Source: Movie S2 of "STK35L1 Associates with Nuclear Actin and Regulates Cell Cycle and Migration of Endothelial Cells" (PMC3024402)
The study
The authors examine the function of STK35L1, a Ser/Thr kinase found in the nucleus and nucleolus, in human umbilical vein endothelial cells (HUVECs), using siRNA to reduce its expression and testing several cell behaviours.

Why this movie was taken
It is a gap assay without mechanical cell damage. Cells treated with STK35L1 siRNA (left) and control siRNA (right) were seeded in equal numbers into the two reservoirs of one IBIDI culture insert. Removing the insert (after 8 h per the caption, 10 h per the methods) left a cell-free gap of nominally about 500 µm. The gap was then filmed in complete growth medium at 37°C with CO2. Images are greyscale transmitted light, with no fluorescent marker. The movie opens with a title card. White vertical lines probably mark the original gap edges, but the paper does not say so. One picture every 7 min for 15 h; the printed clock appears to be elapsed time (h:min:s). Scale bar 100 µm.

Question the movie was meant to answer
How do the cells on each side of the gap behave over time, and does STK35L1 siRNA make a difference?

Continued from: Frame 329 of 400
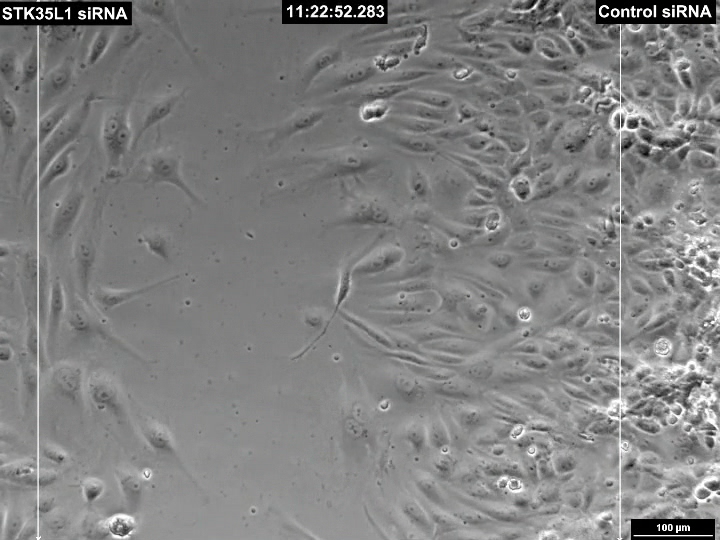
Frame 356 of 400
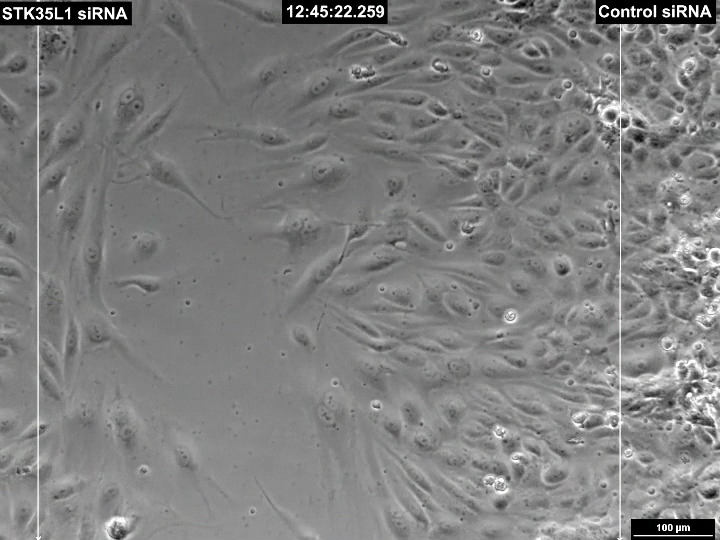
The control front is changing leaders. The former upper leader completes its division: two bodies lie apart at 11:30 and flatten with a bright shared border by 11:45–12:00, so a leader can divide and its daughters rejoin the sheet. The lower leader is drawn into a thin thread along the front by 12:00–12:15, then its lower process breaks up and its body pulls back, probably because tension outlasted adhesion at that end. The neighbour behind it moves in, advancing about 70 µm, so leading looks more like a position than a fixed cell identity. The cell above covers roughly 75 µm, about half of it in a burst between 12:07 and 12:30, while the new upper leader keeps to about 30 µm/h. One bright cell behind the front stays round, more likely dying or loosely attached than mitotic.

The forward STK35L1-depleted cell loses its recovered process again, but now its rear shifts inward by about 25 µm, so the rear anchorage I emphasised was reversible. Two lower cells advance about 30 µm. The slender cell lengthens its process roughly 40 µm with little body movement; only about 40 µm now separates its tip from the nearest control lamella.

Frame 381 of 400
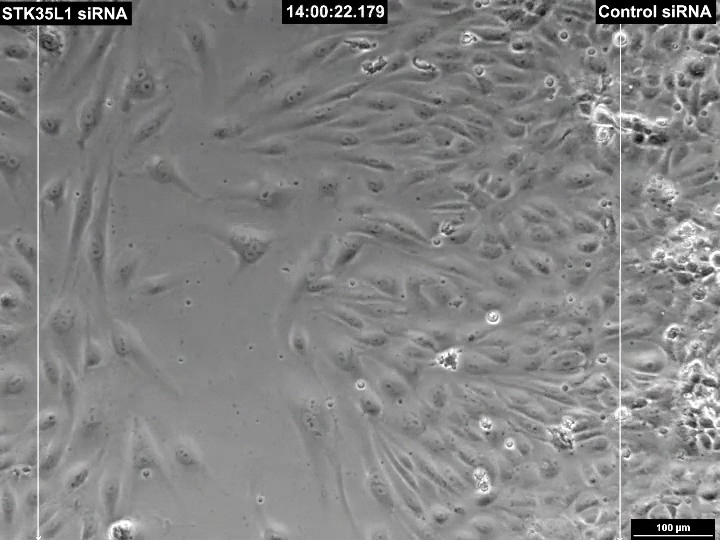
The control front has sped up and is meeting the STK35L1-depleted cells on their side of the gap. The upper leader's nucleus advances about 60 µm in 75 min, a fairly steady 50 µm/h, as its body catches up with its long process. The broad leader gains about 70 µm. The cell below it gains about 65 µm, drawing out a long tail that is gone by 14:00, probably through rear release, which leaves the cell apart from the sheet. The lower front barely moves.

The depleted slender cell withdraws its process by about 40 µm, mostly at 13:52–14:00, just as the broad leader's thin front process meets its tip. Contact inhibition of locomotion would produce this, but the process had already shortened a little and the first touch is too faint to time. Two lower depleted cells gain 25–30 µm, and the forward spindle regrows its process and moves about 10 µm, so their motility persists.

Behind the control front, one cell abruptly becomes ragged and bright by 13:45, suggesting apoptotic blebbing. The round cell drifts undivided, so mitosis remains unlikely there.

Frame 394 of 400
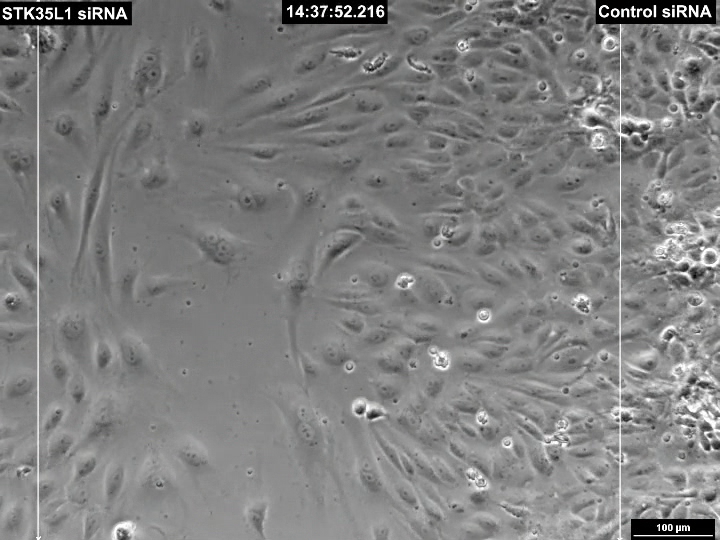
The control cells' leaders keep pushing into the STK35L1-depleted side, most of them now apart from the sheet. The upper leader gains about 35 µm, about a third of it in the first 7.5 min, then slows and becomes compact, as if stored tension pulled its body forward on rear release. The triangular cell advances about 35–40 µm more steadily, so crawling this fast does not need neighbours pushing from behind. Farther down, movement is mostly along the front.

The slender depleted cell loses its remaining process by about 14:22 and flattens where it is, while the broad leader still gains 20–25 µm. Contact inhibition could explain this, but only one partner yields. Other depleted cells mostly reshape, with inward gains of up to about 15–20 µm.

Behind the lower control front, a spindle turns bright and rounds from 14:22 and shows two bright bodies by 14:37. Division is plausible, but their unequal appearance also allows fragmentation. Two other control cells turn ragged, suggesting blebbing and probable death, while the sheet around them stays continuous.

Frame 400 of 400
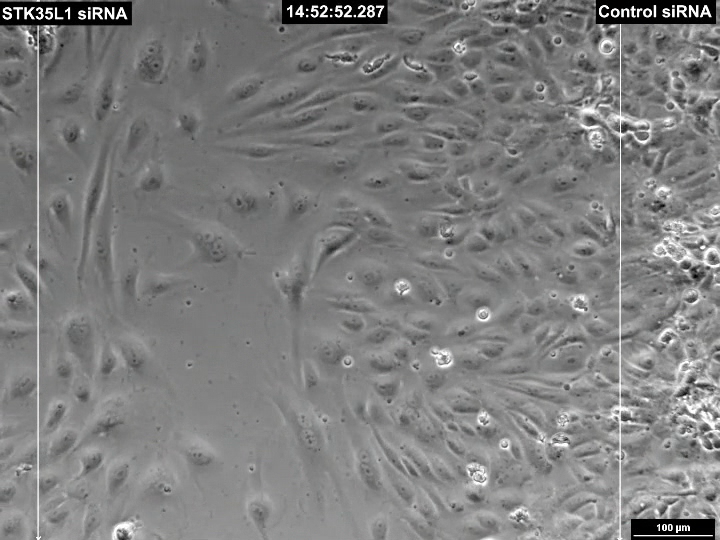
The paired bright bodies behind the lower control front lose their halos within one step, by 14:45, and flattened cells occupy the spot. Such quick respreading favours division over the fragmentation I had allowed, though the daughters were not tracked individually. Nearby, another control cell turns ragged and bright, probably blebbing.

Control leaders now gain only about 10–15 µm, while the lower leader spreads its front with almost no body displacement. Depleted cells mostly gain 10 µm or less, and a long spindle abruptly loses its slender upper process while its other end holds, another sign of fragile protrusion.

The gap ends open but strongly asymmetric: the control sheet has advanced roughly 370–480 µm, with leaders farther, while depleted cells stay sparse and mostly within about 200 µm of their line. STK35L1 depletion therefore accompanies impaired collective advance, with crawling retained. Less persistent movement is plausible, but unequal starting density and fewer followers remain unexcluded in this single field, which cannot say how a nuclear kinase would act.

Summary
Endothelial cells facing open substrate protrude, grip and pull themselves forward, while neighbours coordinate or constrain them. Control cells began crowded and clumped. They extended lamellae by 0:45, carried their bodies 100–130 µm past their line by 3:15, and then advanced as a broad sheet, with leaders often moving about 30 µm/h and up to about 50 µm/h after 12:45. Aligned followers, relaxing crowding and flattening clumps probably fed this front. Four control cells divided, splitting in two at about 7:52, 9:00, 11:22–11:30 and 14:37; these seem too few to drive the advance, though others may have been missed in the crowded sheet. The third was a front leader. Leadership also changed hands around 12:00–12:45, and by about 14:00 several leaders had separated from the sheet.

STK35L1-depleted cells began flatter and sparser. They polarised and crawled, sometimes at control pace (9:22–10:30), but some processes parted, collapsed or reoriented with little body movement. No division was clear among the far fewer depleted cells in view. By 14:52 the gap was narrowed but still open: the control sheet had advanced about 370–480 µm, while depleted cells lay mostly within 200 µm of their line.

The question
The movie answers this partly. It clearly shows asymmetric advance: the control side leads by 3:15 (frame 166), widens its lead by 8:52 (frame 279) and occupies most of the gap at 14:52 (frame 400). STK35L1 siRNA therefore accompanies slower, patchier advance, but frames 279–311 show that depleted cells still crawl. The movie cannot establish reduced motility as the cause, because frame 101 already shows fewer, flatter cells on the visible knockdown strip. Fewer followers, or altered attachment, survival or division, could contribute. It is one field without replicates, rescue or a measure of knockdown, and late meetings between the fronts complicate comparison.

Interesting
1. The two populations differed before migration: controls were clumped, depleted cells spread. Depletion might alter attachment, survival or spreading, or seeding might have been uneven. I am confident of the difference, not its cause. Nuclear counts and spread area at insert removal, with density-matched sides and siRNA-resistant rescue, would test this.

2. The forward depleted cell's leading process parted near 9:00, leaving its tip anchored; the stranded piece lengthened back and rejoined the cell by 9:45, and the process was lost again by about 12:30. Unstable adhesion or excess tension is possible. The sequence is clear, but its link to depletion is weak, because controls also retract processes. Paxillin and actin imaging, traction microscopy and tracking of many isolated cells of both types would help.

3. Leadership passed between control cells. One long-standing leader, already passed by its neighbour, rounded and divided at 11:07–11:30; another was overtaken around 12:00–12:45; and separated leaders varied between stalling and steady advance. Leadership may depend on position more than fixed identity. Confidence is moderate, from few cells. Leader ablation and VE-cadherin blockade with single-cell tracking could test it.

